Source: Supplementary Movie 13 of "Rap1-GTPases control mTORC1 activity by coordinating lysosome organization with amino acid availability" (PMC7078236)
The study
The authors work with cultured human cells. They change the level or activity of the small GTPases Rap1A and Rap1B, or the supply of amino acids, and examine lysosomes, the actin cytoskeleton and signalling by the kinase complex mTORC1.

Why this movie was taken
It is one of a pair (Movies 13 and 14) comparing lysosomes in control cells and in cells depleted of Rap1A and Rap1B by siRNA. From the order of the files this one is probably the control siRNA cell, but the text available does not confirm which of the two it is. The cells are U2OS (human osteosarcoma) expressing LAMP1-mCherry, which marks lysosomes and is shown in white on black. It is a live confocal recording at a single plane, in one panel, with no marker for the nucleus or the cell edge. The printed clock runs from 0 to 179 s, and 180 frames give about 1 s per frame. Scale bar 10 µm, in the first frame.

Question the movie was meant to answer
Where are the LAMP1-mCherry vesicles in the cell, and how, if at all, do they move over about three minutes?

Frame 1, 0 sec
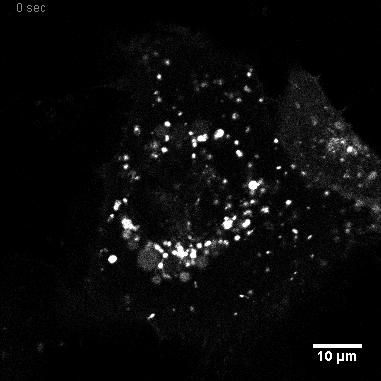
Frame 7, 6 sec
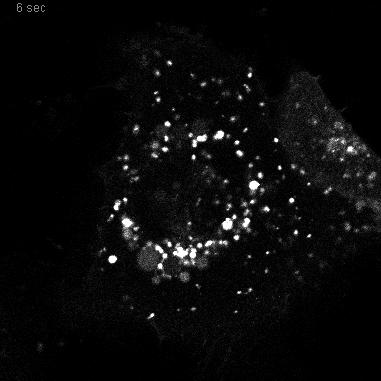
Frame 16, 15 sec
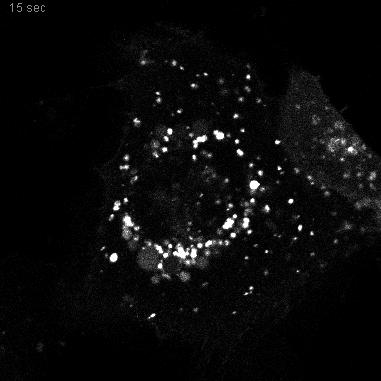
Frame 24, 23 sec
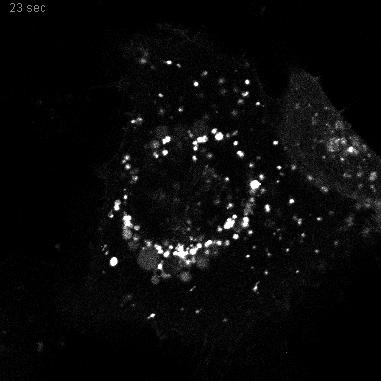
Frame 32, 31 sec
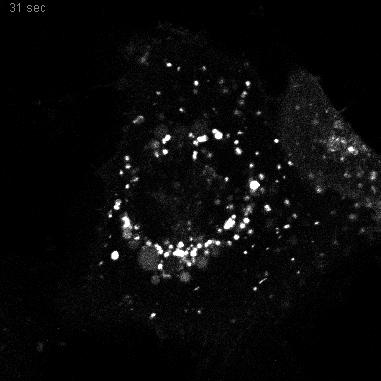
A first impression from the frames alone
Large LAMP1 bodies look evenly filled, although the tag should sit on the limiting membrane. The largest dim bodies (one nearly 5 µm wide) appear as grainy, filled discs with no brighter rim, and they hold position for the whole movie. LAMP1 spans the membrane once, and a C-terminal mCherry would face the cytosol, so an optical section through a swollen endolysosome should look like a ring. An even fill suggests internal membranes carrying LAMP1, mCherry released into the lumen by microautophagy or partial degradation, autofluorescent storage material, or a section grazing the top of a vacuole. The first two would mean these bodies are turning over lysosomal membrane, not merely swelling. The C-terminal tag position is assumed from common practice and is not stated in the background.

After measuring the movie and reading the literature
Large lysosome-like bodies evenly filled with membrane tag
In one human cell, five of five measured large round bodies beside the nucleus glow through to their centres with no bright rim, although the label is attached to a protein expected in their outer membrane; glowing contents are the likeliest reason, but an out-of-focus view of their caps cannot be ruled out.

The deciding test, a z-stack, does not exist for this movie, and neither does an untransfected control; what follows on cause is inference.

The movie shows a control-siRNA cell. Most LAMP1-mCherry vesicles are small and saturated, but at least seven large, dim, round bodies sit against the presumed nuclear ring. The first reader called them filled discs without rims. In the five I could measure, five of five have bright centres, and none has a strong rim.

The largest (4.7 µm) is flat from its centre through most of its radius and then drops; four others, 1.9-3.7 µm wide, are brightest in the middle. A labelled membrane cut through the middle predicts a dark centre (centre/peak 0.00-0.30); observed centre/annulus is 1.09-1.26. Added rims shift the fit in proportion, and the largest body needs none, although its fitted rim is negative, so the simple model is imperfect. Two smaller bodies allow a weak rim. Grain in the largest body is detector noise: its pattern does not persist from one second to the next, while the neighbour cell's does. It drifts 0.7 µm in three minutes.

My best explanation, at about even odds, is fluorescent lumen: fast, unresolved internal vesicles carrying LAMP1-mCherry, or mCherry freed by digestion. Both have precedent, in drug-treated cells and for a lumenal fusion in U2OS. The main rival is optical. The cap of an ordinary membrane vacuole, seen out of focus, fits the largest body marginally better than a filled sphere if the slice is nearly 3 µm thick (431.8 vs 434.6), and clearly worse at 1.4 µm or less. For the four smaller bodies the models nearly tie. All five would need their poles at the focal plane, which seems unlikely but possible. Smoothness and bleaching do not separate the two; one body dims faster than the frame and one does not dim.

The inference that these bodies are turning over membrane is not shown. Free tag would record past delivery, LAMP2 is very stable, and endogenous LAMP1 was reported spared by selective turnover (cited).

None of five other movies shows a convincing case. The source paper prints this cell in Supplementary Fig 11f without marking the discs, shows intralumenal cargo by EM after starvation and speculates on membrane turnover. Beyond the nearest paper, only an even fill in one control-siRNA cell is left as new: a real observation of modest interest.

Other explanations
1. Out-of-focus or grazing cap of an ordinary membrane-labelled vacuole, about 35%. FOR: equal or marginally better D1 fit at axial FWHM 2.9 µm (431.8 vs 434.6, 371 d.o.f.); near ties in the four smaller bodies; slightly domed profiles; pinhole not given in the passages read. AGAINST: at FWHM 1.44 µm or less chi2 is 562 or more; all five bodies, 1.9-4.7 µm wide, would need their poles at the focal plane, unless they share a resting surface.
2. Autofluorescent storage material or digested cargo, about 8%. FOR: no untransfected control; uneven bleaching. AGAINST: no fixed texture in D1 and D1 bleaches like the frame, both weak.
3. Fluorescent material taken up from a neighbour, about 5%. FOR: the neighbour has a diffuse signal. AGAINST: no uptake seen.
4. Compression, saturation or blur artefact, about 2%. AGAINST: D1 is unsaturated, moves, keeps its edge and persists for 180 frames.

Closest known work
NEAREST: PMC11151102 (opened): LAMP1-mCherry enters rapidly moving internal vesicles of lysosomes in MCF10A cells after monensin or nigericin, with lysosomes enlarged for live SIM. Same: same kind of tagged protein inside enlarged lysosomes. Differs: drug-induced, vesicles resolved, two markers. It notes that LAMP1 was earlier found excluded from this selective turnover. LEFT AS NEW: only an even, rimless fill in large bodies of one control-siRNA U2OS cell, with no lysosomal drug mentioned for that movie.
PMC3931630 (opened): mCherry is cleaved from lumenal NPC2 in U2OS and other cells. Differs: not a membrane protein with a cytosolic tag.
PMC8337054 (opened): GFP on the cytosolic side of RNF152 enters the lysosome lumen via ESCRT and free GFP is found inside; LAMP2 is very stable, which argues against fast LAMP turnover.
PMC8967991 (opened): ESCRT-I and lysosomal membrane protein turnover; mechanism only.
PMC10085801 (opened): red tags resist lysosomal proteases and can be cleaved from fusions in C. elegans.

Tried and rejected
First profile run gave no output; rerun with fewer settings. D5 fit discarded because it drifted. Bleaching is too uneven between bodies to separate mCherry from autofluorescence. Grain as lasting internal texture rejected in D1: it does not persist between frames. Smoothness and bleaching as evidence for lumen over cap rejected: a cap predicts the same. Detector hits in Movies 4, 5 and 14 rejected by position or appearance, a judgement by eye. Literature searches found no report of evenly filled LAMP1-mCherry bodies in untreated cells; they match titles and abstracts of open papers only.

